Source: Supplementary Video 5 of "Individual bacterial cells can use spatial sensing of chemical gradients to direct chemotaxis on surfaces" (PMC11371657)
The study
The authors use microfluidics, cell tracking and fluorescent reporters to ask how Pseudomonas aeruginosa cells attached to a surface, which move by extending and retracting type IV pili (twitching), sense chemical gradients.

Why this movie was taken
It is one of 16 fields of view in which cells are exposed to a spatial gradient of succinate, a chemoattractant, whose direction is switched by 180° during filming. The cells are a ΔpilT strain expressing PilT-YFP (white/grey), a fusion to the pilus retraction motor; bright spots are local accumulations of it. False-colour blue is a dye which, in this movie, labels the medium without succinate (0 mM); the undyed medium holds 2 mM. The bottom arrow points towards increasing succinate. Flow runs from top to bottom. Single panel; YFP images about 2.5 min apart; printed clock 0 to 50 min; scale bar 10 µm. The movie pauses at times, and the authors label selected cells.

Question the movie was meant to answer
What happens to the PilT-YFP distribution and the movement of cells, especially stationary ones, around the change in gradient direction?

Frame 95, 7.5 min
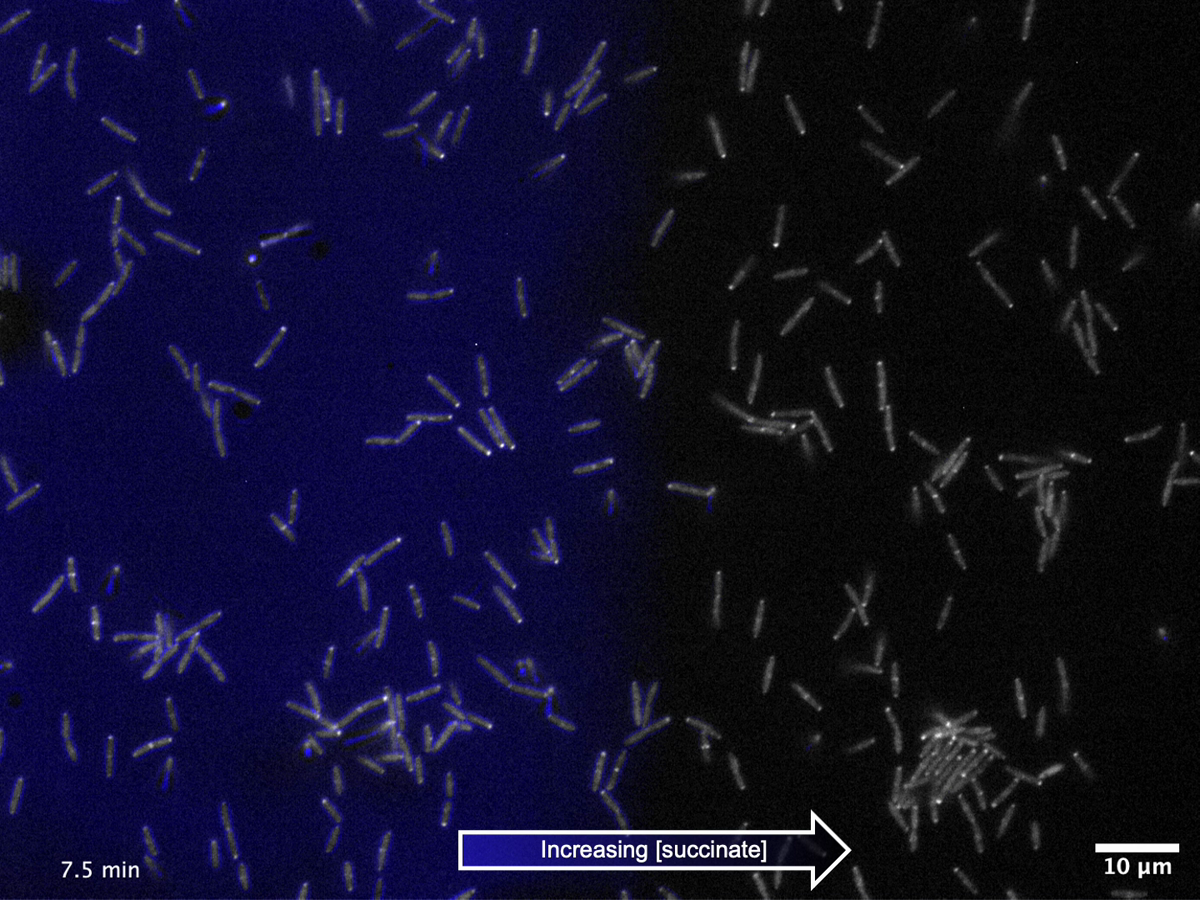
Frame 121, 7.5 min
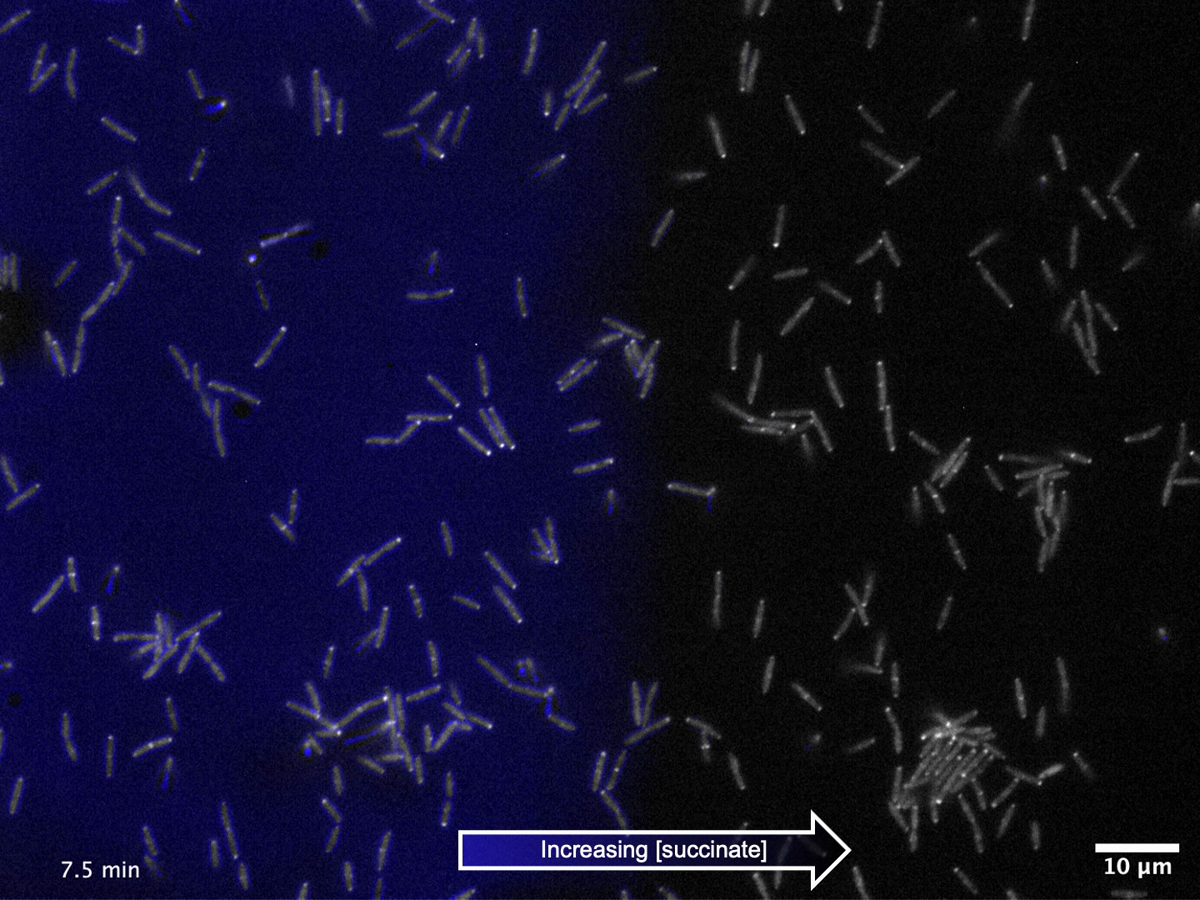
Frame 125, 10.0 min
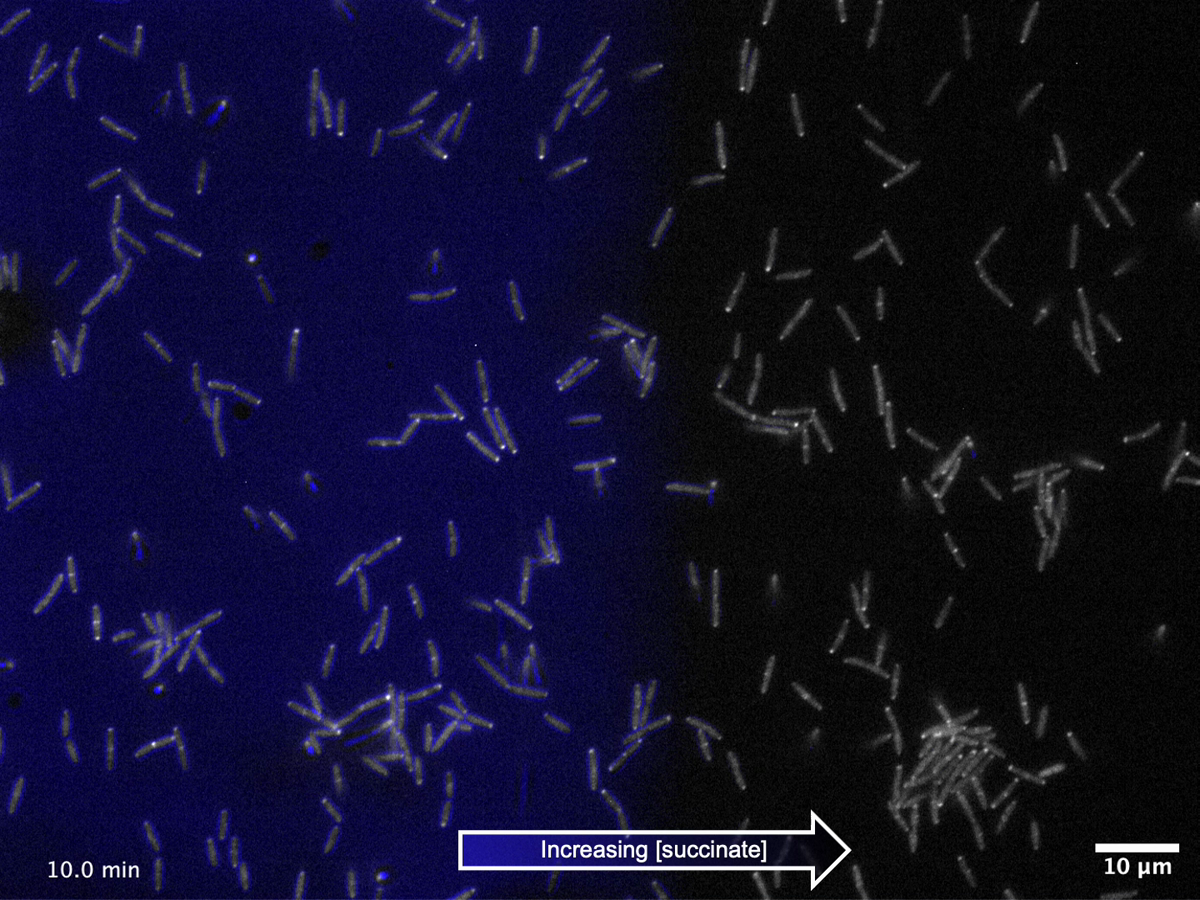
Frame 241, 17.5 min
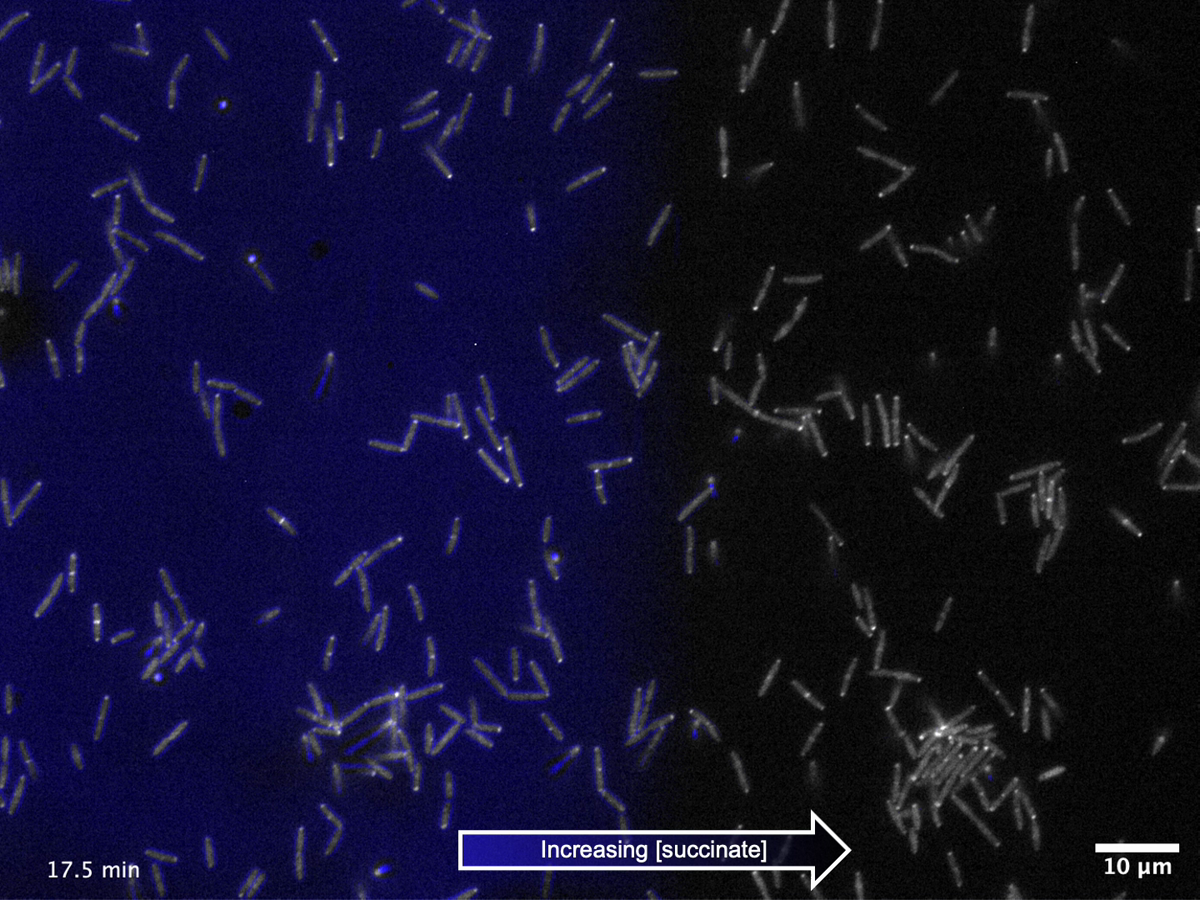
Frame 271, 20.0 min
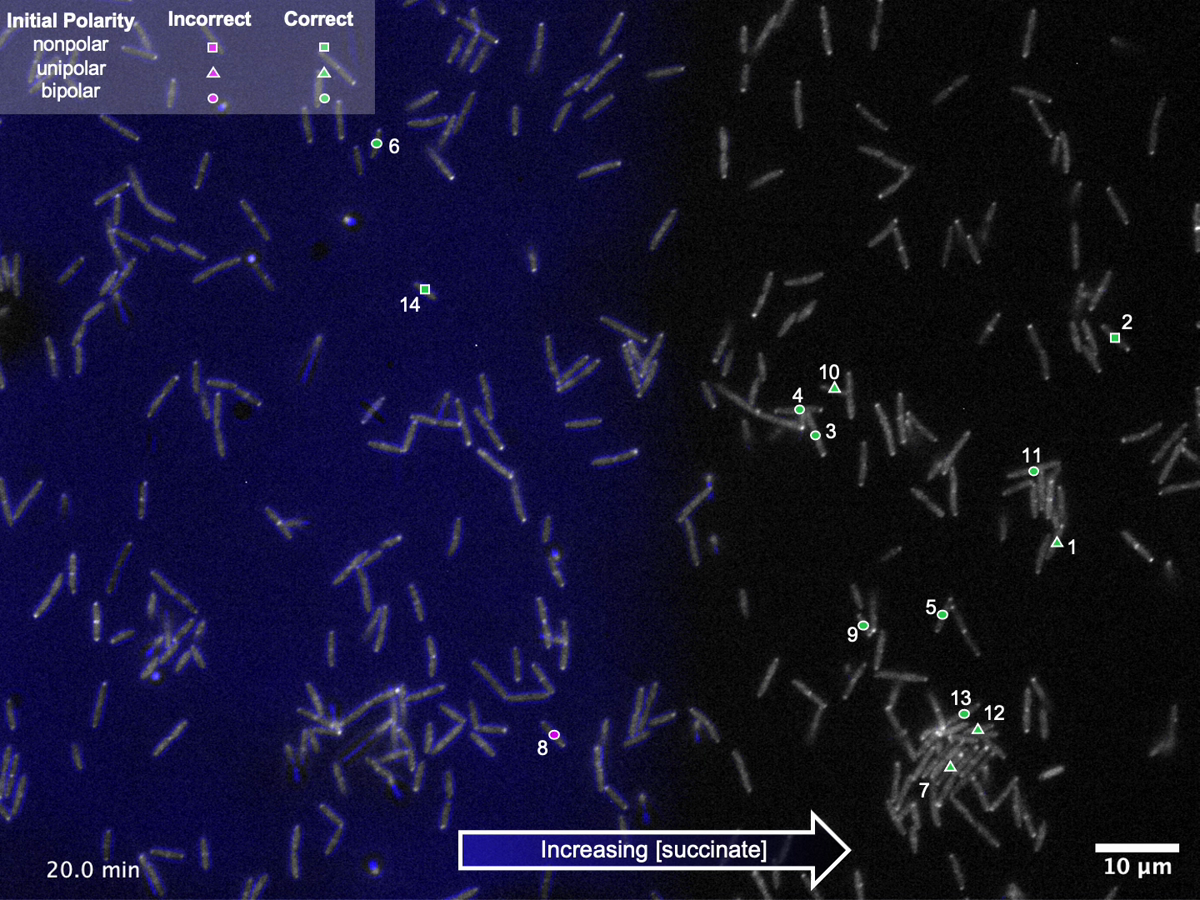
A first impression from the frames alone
Scored cells sit mostly on the side that will lose succinate, and the only incorrect one is on the other side. The frames show 11 marked cells (1-5, 7, 9-13) on the original succinate-rich side, all scored correct, and only 3 (6, 8, 14) in the succinate-free stream, with cell 8 incorrect. Isolated cells are plentiful on the dyed side, so the imbalance does not look like simple density. Cells on the rich side get a new spatial gradient and a large temporal fall together. In this field the scored repolarisation is therefore strongly confounded with falling succinate, although the two correct cells on the other side (6 and 14) count against a fall being strictly required.

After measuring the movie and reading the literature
Most scored cells had just lost succinate
In six of the sixteen movies, 40 of 56 marked stationary cells sat where succinate was about to drop, a pattern the authors themselves counted across all their movies, tested and explained.

The decisive test, a uniform 2 to 0 mM succinate step read with PilT-YFP, was not found in the paper and cannot be run here, so what causes the pattern is untested.

Pseudomonas cells on a surface pull themselves along with pili, and PilT-YFP usually collects at the leading pole. When the gradient is flipped, stationary cells that shift PilT to the new up-gradient pole are scored correct. The first reader noticed that most scored cells sat where succinate was about to fall.

That count is right: 11 of 14 marked cells lie on the 2 mM side, all correct, and 3 on the 0 mM side, one incorrect. Alone the field is weak (p=0.057 for side, p=0.21 for accuracy). Density does not explain it, since segmented cell area is equal on both sides.

Four of five other movies agree, including two where dye labels the rich medium; Video 1 does not. Over six movies, 40 of 56 events are on the rich side (p=0.0018). Dividing by pooled cell area gives p=0.076; stratified by movie, 30.3 are expected and p=0.005. Dropping near-boundary cells keeps the skew but loses the accuracy difference (p=0.074 at 5 µm, 0.24 at 10 µm), and by movie the sign test is p=0.22. My stationary counts miss packed clusters, so I do not lean on them.

The source already reports this. Extended Data Fig. 8 has 110 of 161 events after a fall and 51 after a rise, with 100/110 and 39/51 correct. The text attributes it to stronger responses at low absolute concentration, and steady-gradient moving cells behave that way. Slow and rapid uniform changes did not alter reversal rate, but they were smaller and did not use PilT in stationary cells.

"Confounded" is therefore partly supported. Fall, low final concentration and side go together. Yet the paper's main conclusion rests on direction, and correct events outnumber incorrect ones after a rise as well (39 v 12). A fall has no direction, so by inference it could change how often stationary cells repolarise but not which pole they choose. Priming by the fall stays possible but unlikely.

Cell 2, marked nonpolar and correct, keeps a bright lower-right spot from 7.5 to 50 min, and I could not see the scored change. Its table entry was unavailable, so I draw no conclusion about misclassification.

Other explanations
1. The fall itself raises responsiveness, with the new gradient giving direction (about 15%). For: the event excess. Against: uniform falls do not change reversal rate, either slow (Extended Data Fig. 5) or rapid (Extended Data Fig. 6), and incorrect events are not raised after a fall (10 v 12). Those steps span only about 1.16 to 0.84 mM and score reversals, so a 2 to 0 mM step in stationary cells is untested.
2. More eligible cells, packing or history on the rich side (about 15%). Against: equal area in the main movie; six-movie skew survives stratified cell area (p=0.005). For: pooled normalisation gives p=0.076, the sign test by movie p=0.22, and eligible stationary cells were not counted reliably.
3. Manual-scoring bias or visibility in dyed medium (about 5%). Against: the excess follows succinate in Videos 10 and 14, where dye marks the rich side. For: cell 2's score could not be reproduced by eye.

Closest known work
Nearest: PMC11371657 (source, opened): same finding in all 16 movies, tested and discussed. What is left as new is only a rough per-side cell denominator in six movies. PMC12632253 (review, opened by passages): summarises the source's spatial-sensing result; fall/rise asymmetry not in the passages read. PMC9734745 (opened by passages): antibiotic gradients were switched but cells stopped or detached; different stimulus, no PilT readout. PMC10519157 (search entry only): PilG/PilH control of polarity by a mechanical signal.

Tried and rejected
Simple density in the main field: rejected. Dye artefact: rejected, skew holds when dye marks the rich side. Pooled normalisation (p=0.076): replaced by stratifying by movie (p=0.005), both reported. Near-boundary cells as the source of the skew: rejected for event numbers, not for accuracy. First automatic marker count returned nothing; markers were read by eye. Stationary counts are indicative only, because clusters are missed.

